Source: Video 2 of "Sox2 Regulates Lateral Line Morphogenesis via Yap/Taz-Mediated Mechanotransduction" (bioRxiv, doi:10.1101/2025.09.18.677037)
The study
The authors ask how transcription factors and the mechanosensitive co-activators Yap and Taz influence the posterior lateral line primordium, a group of cells that migrates along the trunk and leaves behind cell clusters (proneuromasts) that become sensory organs called neuromasts. They use mutants, overexpression, drugs and live imaging.

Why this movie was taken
To compare the primordium live in a WT embryo (top) and a yap-/-; taz+/- embryo (bottom; no yap, one working copy of taz). Both carry cldnB:lynGFP, which labels the membranes of all lateral line cells; other cells in view also show signal. The display is greyscale, with signal dark on a light background. Each frame is a maximum intensity projection. Imaging began at 25 hours post-fertilization; the legend gives 1 min intervals, and the printed clock runs from 0 to 720 min. L2 and L3 label individual neuromasts. Separate stage positions were stitched together for display. Scale bar 200 µm.

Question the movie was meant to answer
How do primordium migration and the deposition of cell clusters compare between the two genotypes over time?

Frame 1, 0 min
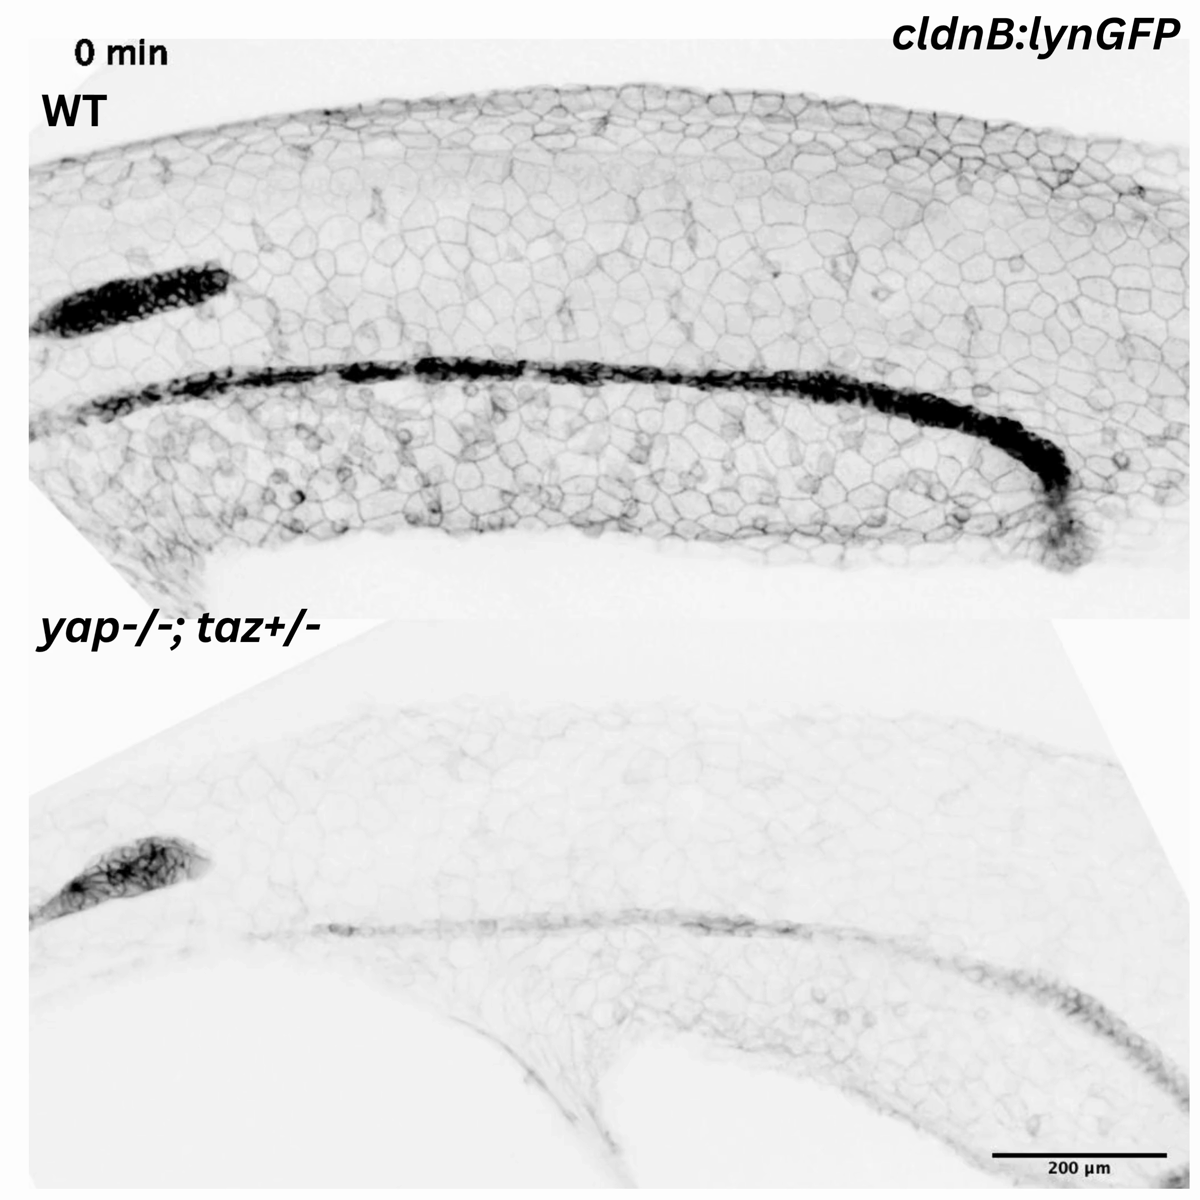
The posterior lateral line primordium is a cohesive group of cells that crawls toward the tail beneath the skin, building sensory organs as it goes. From other zebrafish work, its cells follow a stripe of Cxcl12a using Cxcr4b at the front, while Ackr3b at the rear removes the ligand and so keeps a self-generated gradient. Wnt activity keeps the leading cells proliferative and progenitor-like; Fgf signalling makes trailing cells assemble into epithelial rosettes, which slow and drop off as proneuromasts. Speed, cell supply and rosette formation together should therefore set where clusters land. The experiment asks what changes when Yap is absent and Taz is halved; earlier work tied Yap to primordium growth.

At 25 hpf, both primordia lie over the anterior trunk with their leading ends toward the tail, and neither has left a visible cluster behind. The WT group is thick along most of its visible length, whereas the mutant group is broad in front and tapers rearward, perhaps reflecting fewer trailing cells, although the view cuts off its rear. The weaker mutant signal extends to skin and pronephric duct (the long ventral tube), so it probably reflects transgene dose or display rather than a primordium-specific defect. Polygonal outlines are overlying skin cells.

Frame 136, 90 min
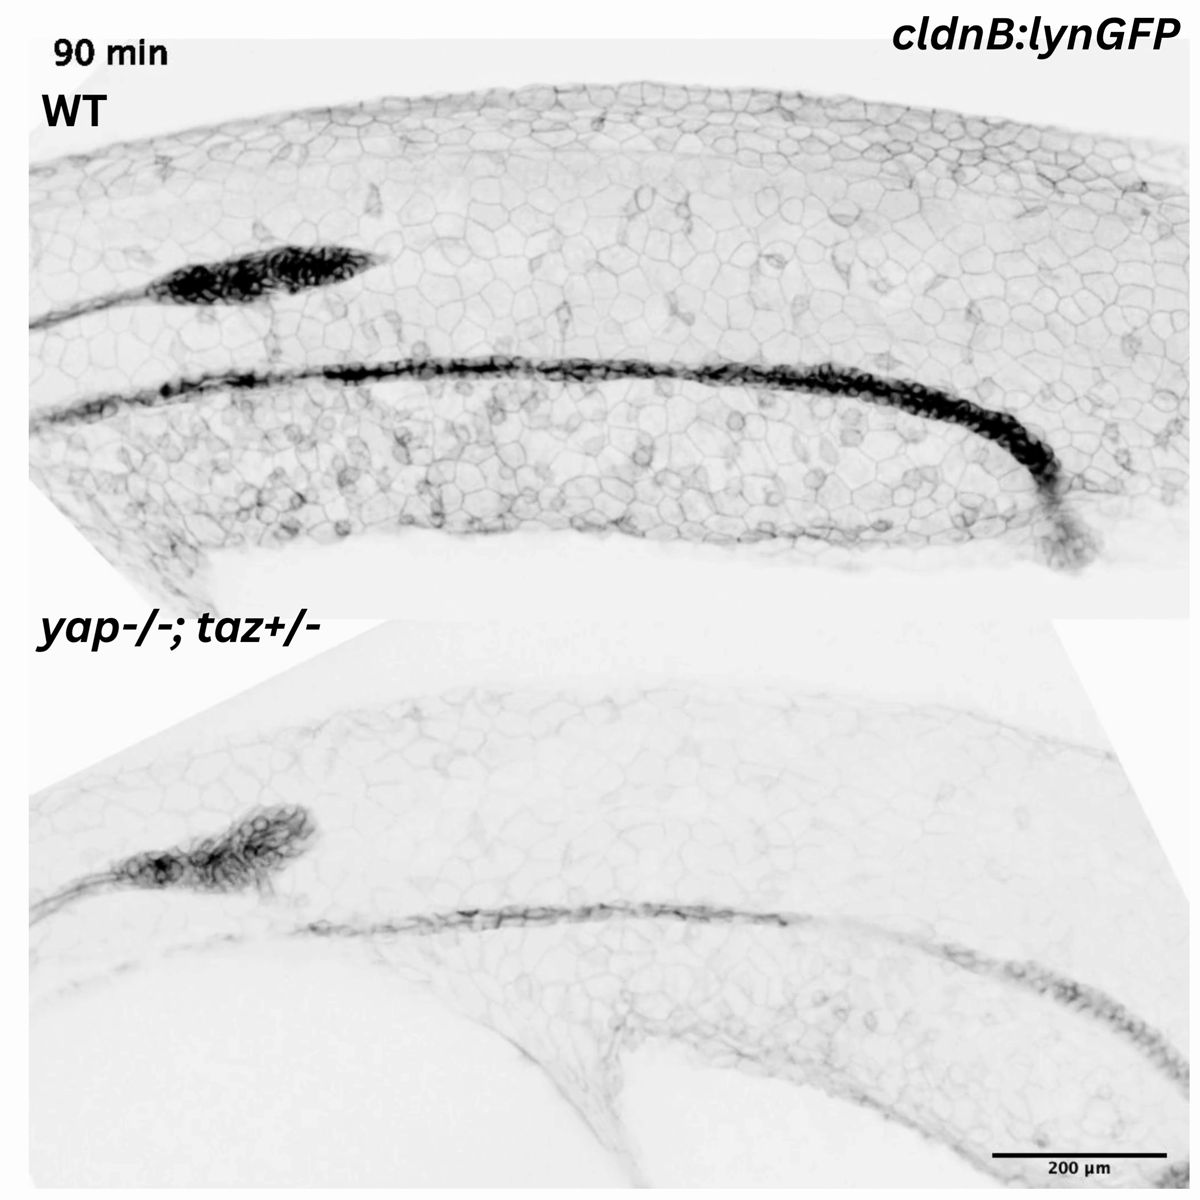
Both primordia are migrating as cohesive collectives, so losing Yap and half of Taz has not stopped guidance or cell motility. The WT leading edge gains roughly 165 µm in 90 min, and the mutant edge roughly 130 µm. The mutant is perhaps somewhat slower, but one embryo cannot settle that. Its front also begins to lose its line: from about 60 min the leading cells veer dorsally, while fine processes from the ventral margin behind them reach toward the pronephric duct. Cells at the front thus seem to be pulling or exploring in two directions, which could mean weakened guidance or polarity, though a curved path for the cue would look similar.

As the rears come into view, each group pays out a thin strand, probably mostly interneuromast cells, which in other zebrafish work link successive organs. Neither has released a separate cluster. In the mutant, membranes converge on one focus in the narrow rear and on another about 60 µm ahead, so at least two rosettes are probably assembling. Visible lengths are similar, about 230 to 255 µm, so my suggestion of fewer trailing cells now rests only on the narrower rear and needs a cell count.

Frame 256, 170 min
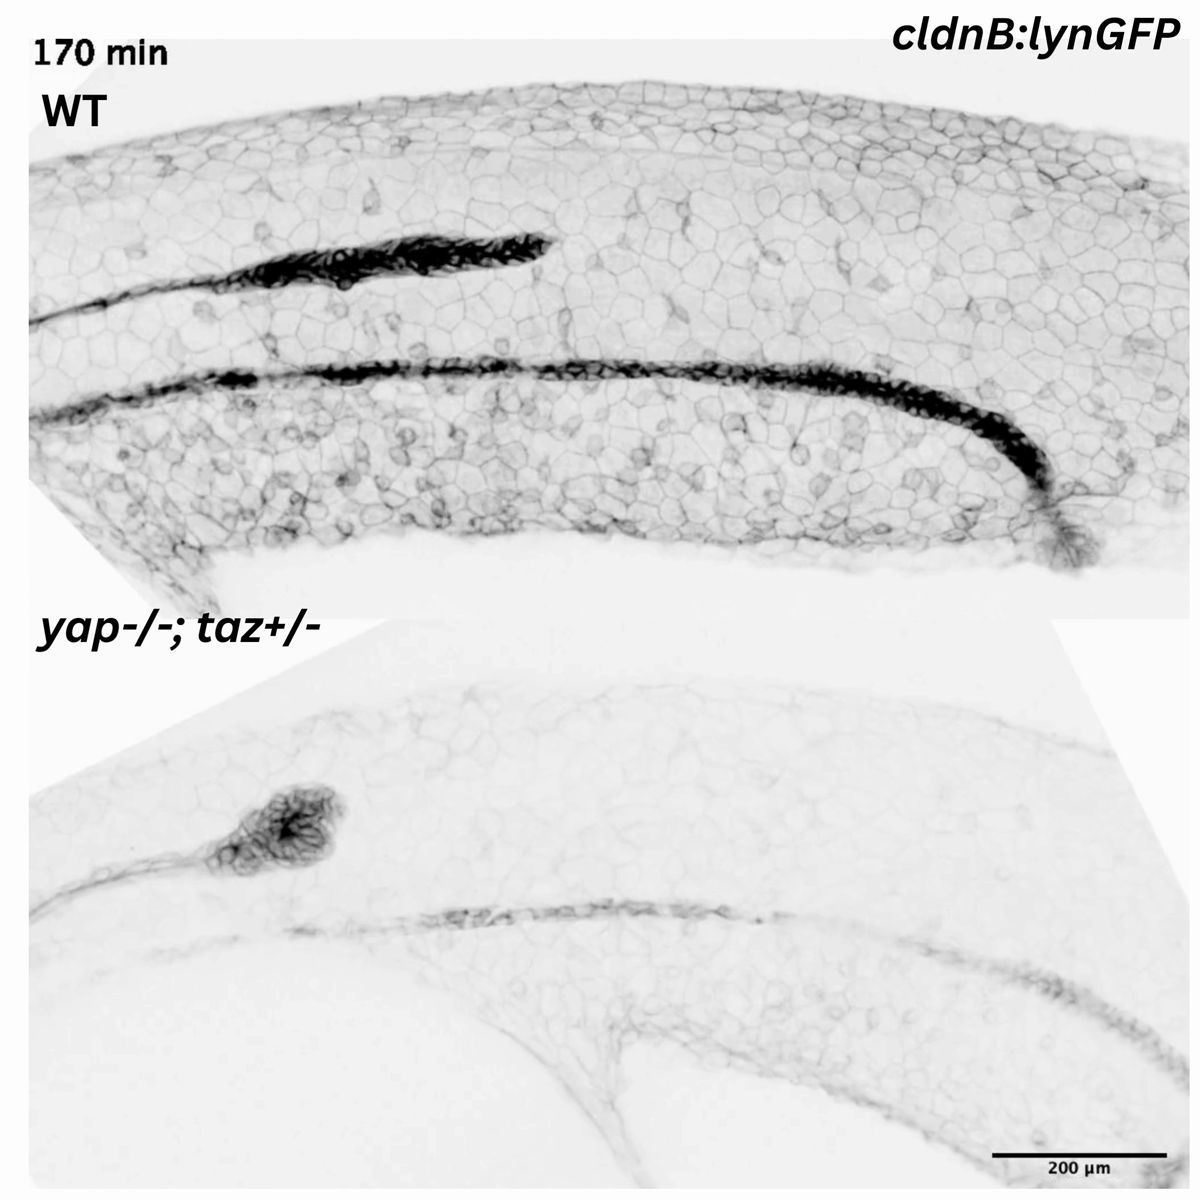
The two primordia now deform in opposite ways because their fronts and rears move at different speeds. In WT, the leading cells crawl steadily tailward, gaining about 200 µm in 80 min, while the rear moves only about half as far. The group therefore lengthens to roughly 350 µm and narrows, more likely through stretching and cell rearrangement than proliferation alone. Slowing trailing cells would be expected before proneuromast deposition, but no cluster has separated yet.

In the mutant, the front gains only about 30 µm and stops near 110 min with its dorsal bend, while the cells behind keep coming. Both rosette foci advance by roughly 80 µm, so the leading domain is squeezed and the group packs into a rounded mass about 150 µm long. The foci remain separate, a smaller rear one and a stronger one ahead. The trailing cells can still move, so the leaders may have strayed from the Cxcl12a path or lost polarity or traction; this view cannot separate these, and the stall may be temporary or particular to this embryo. In other zebrafish work, slowing the leading cells alone compresses the primordium in this way [PMC13405218]. Compaction also makes length a poor guide to cell number.

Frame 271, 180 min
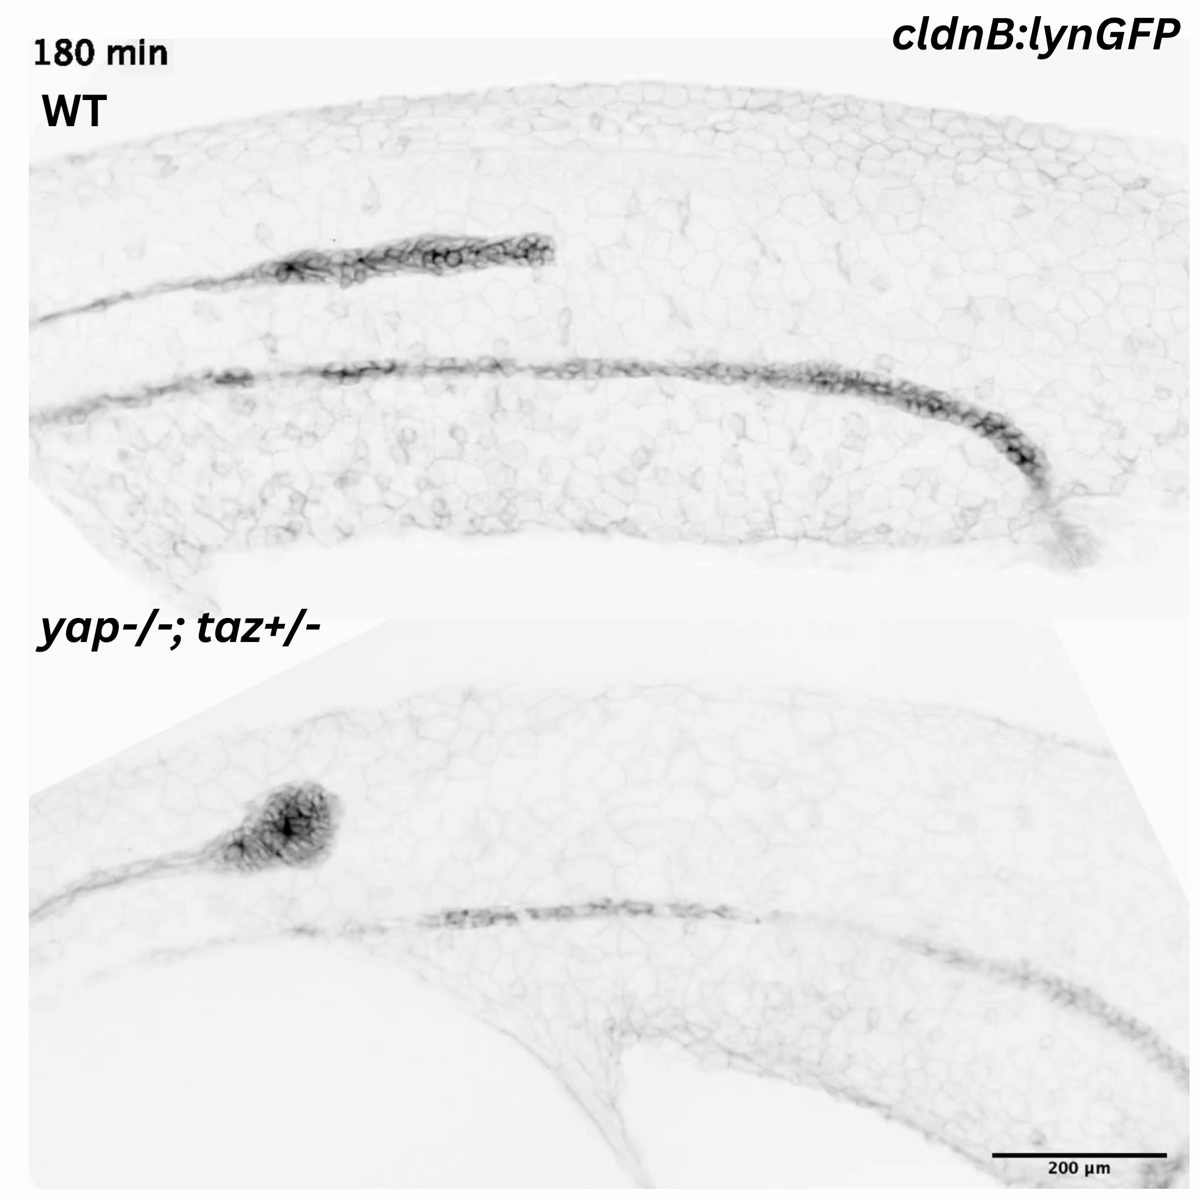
The WT leading cells have almost stopped while the rear keeps coming and organizes for deposition. The leading edge gains only a few micrometres in ten minutes, where earlier speed predicts about 20, and it changes from a tapered tip to a blunt, nearly straight end. Skin-cell outlines continue unbroken past it, so this is probably a real pause with the leaders pulled in, though a hidden stage seam cannot be wholly excluded. Behind it, the thick rear shifts 15 to 25 µm tailward. With membranes less saturated here, they converge on a compact focus near the rear, probably the apically constricted centre of a rosette and a candidate proneuromast, still joined to the group. A rounded cell bulging from the ventral margin is replaced by two adjoining cells, probably a division, so proliferation accompanies migration.

The mutant front still gains no ground. Its lobed margin smooths into a rounder mass, and the rear focus closes on the stronger one ahead, to about 50 µm, so its cells are still rearranging and holding together without net advance. This fits epithelial cohesion being retained while directional movement fails, though an unstable front or lost guidance remain equally possible. Neither embryo has released a cluster.

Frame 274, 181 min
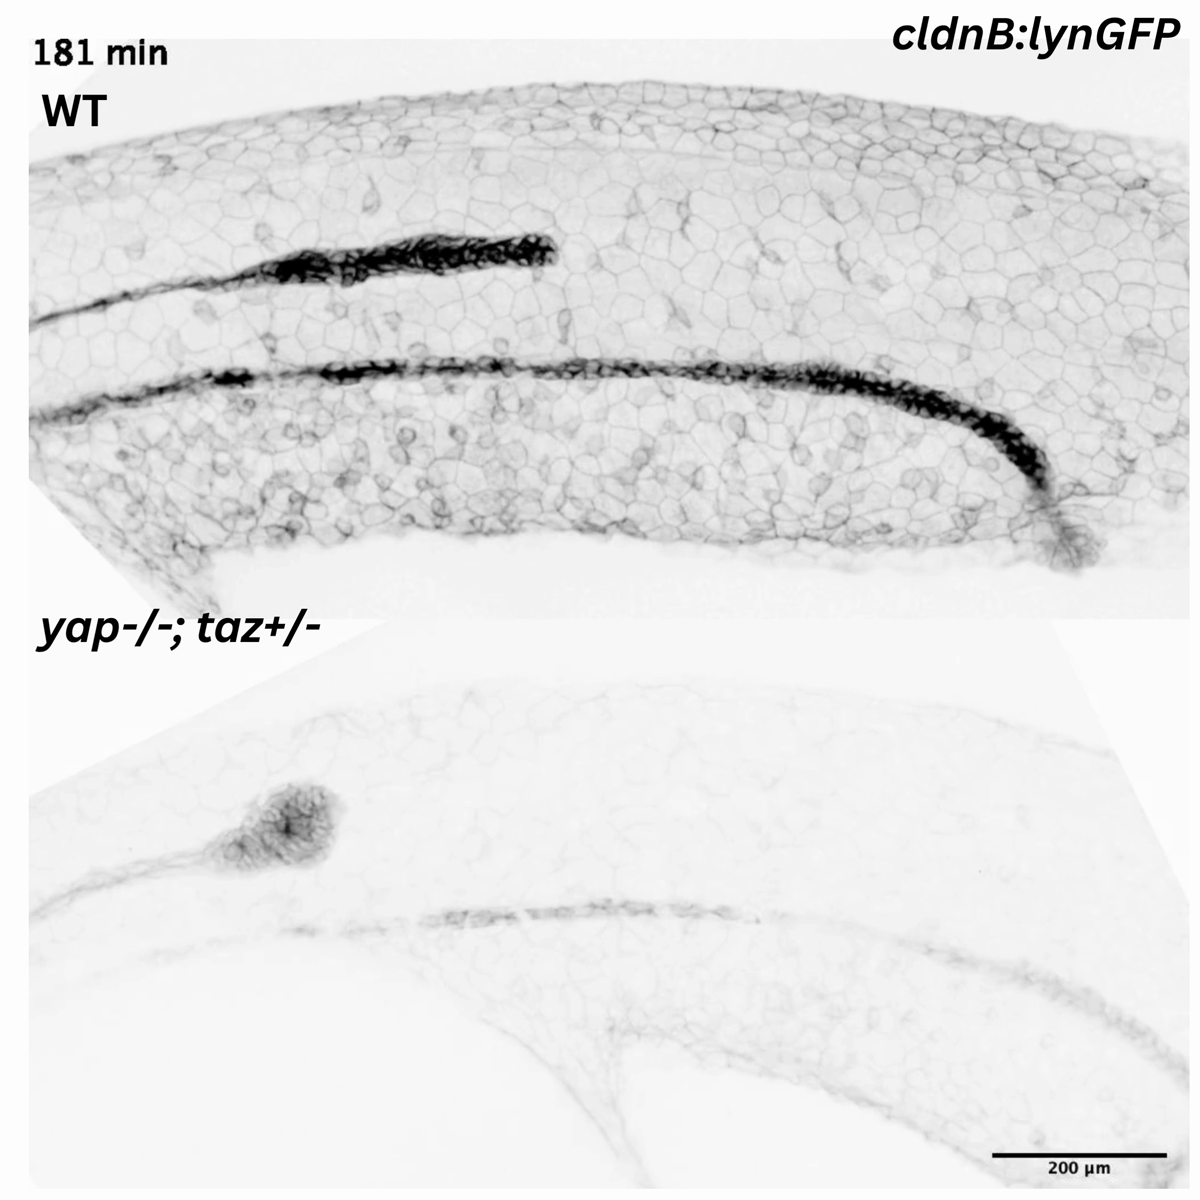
Neither primordium visibly advances, reshapes or releases a cluster in this one minute. At the 2 to 2.5 µm/min that the WT front averaged earlier, only a couple of micrometres would be expected, too little to judge here. The WT end remains blunt at the same place, which is compatible with the pause suspected in the preceding minutes but cannot test how long it lasts.

Membrane signal jumps up in the WT primordium, skin and duct together while it fades throughout the mutant. Tissues this different would not all change lynGFP levels in opposite directions within a minute, so this is a display change, not altered transcription or membrane content. It strengthens the earlier caution that the weaker mutant signal says little about Yap/Taz function. The WT rear focus is now masked by saturation, not dispersed, so the candidate rosette still stands. The mutant keeps its rounded mass and dominant focus, so its cells remain cohesive, but one minute cannot test whether the stall is lasting.

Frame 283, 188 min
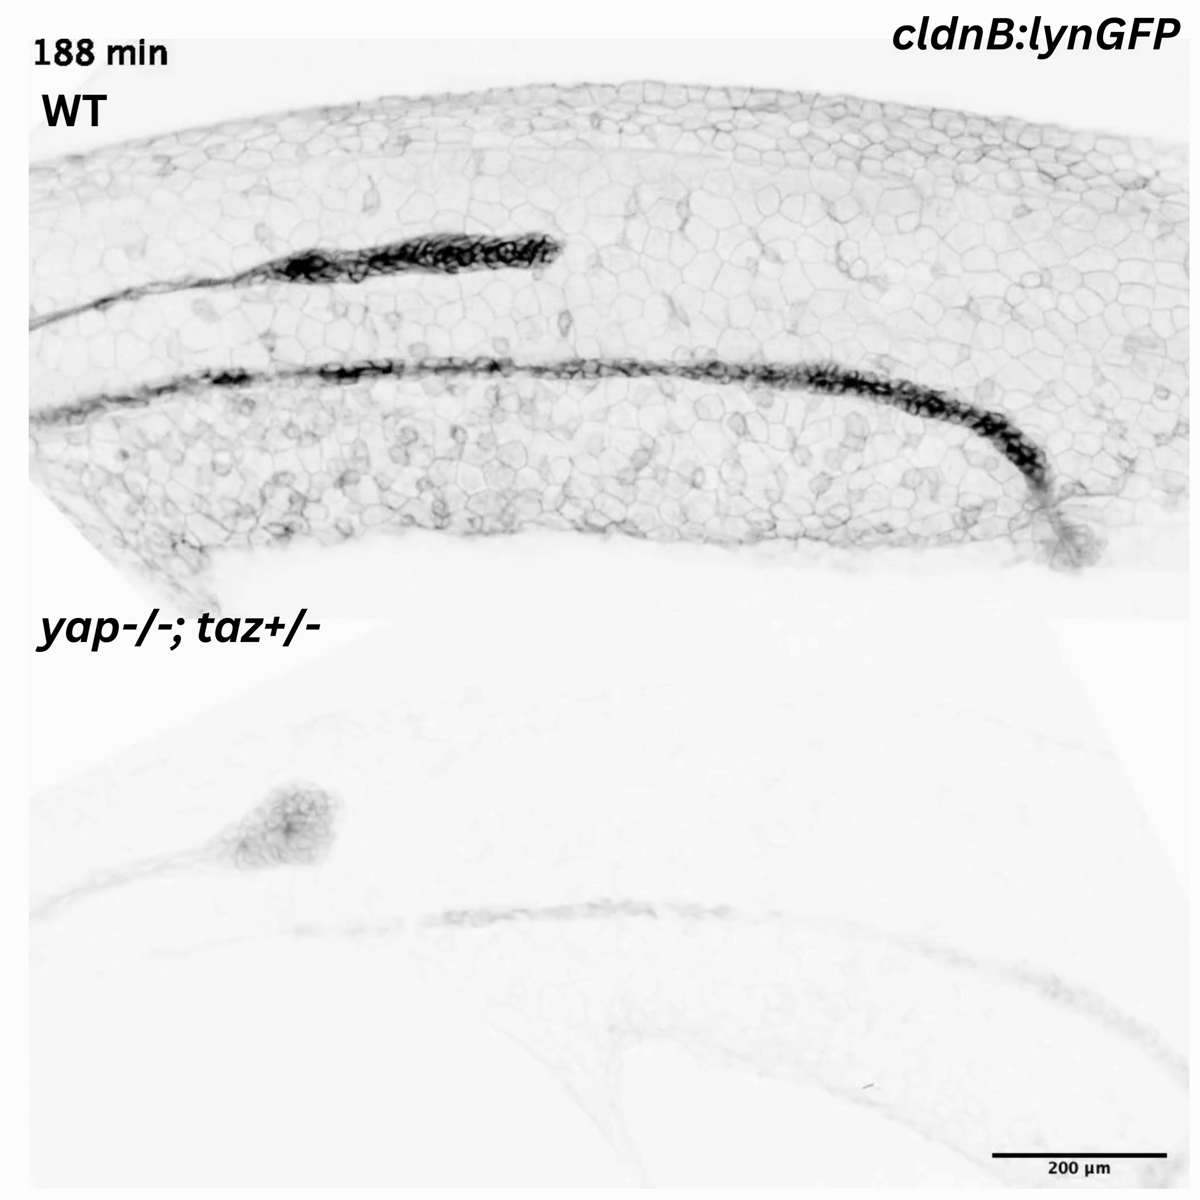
The WT primordium is compacting: its leading cells advance slowly while its rear, a candidate proneuromast, closes up behind them. The leading edge gains perhaps 5 to 10 µm in seven minutes, roughly half its earlier pace or less, and the tip is becoming less squared off, so the leaders are probably beginning to extend again. With saturation reduced, the compact rear focus reappears, supporting masking rather than loss of the rosette. A looser, paler stretch with a few rounded cells lies between this cluster and the body ahead, probably where cells will thin out if the leading group pulls away, but the cluster remains attached.

The mutant mass makes no measurable headway and keeps its rounded shape and dominant focus. Its cells therefore remain cohesive, probably arranged as a rosette-like epithelium, while the stall continues; whether guidance, polarity or traction is lacking remains open. Its membrane signal rises and falls together with that of skin and duct, so this is not a change in Yap/Taz-dependent expression.

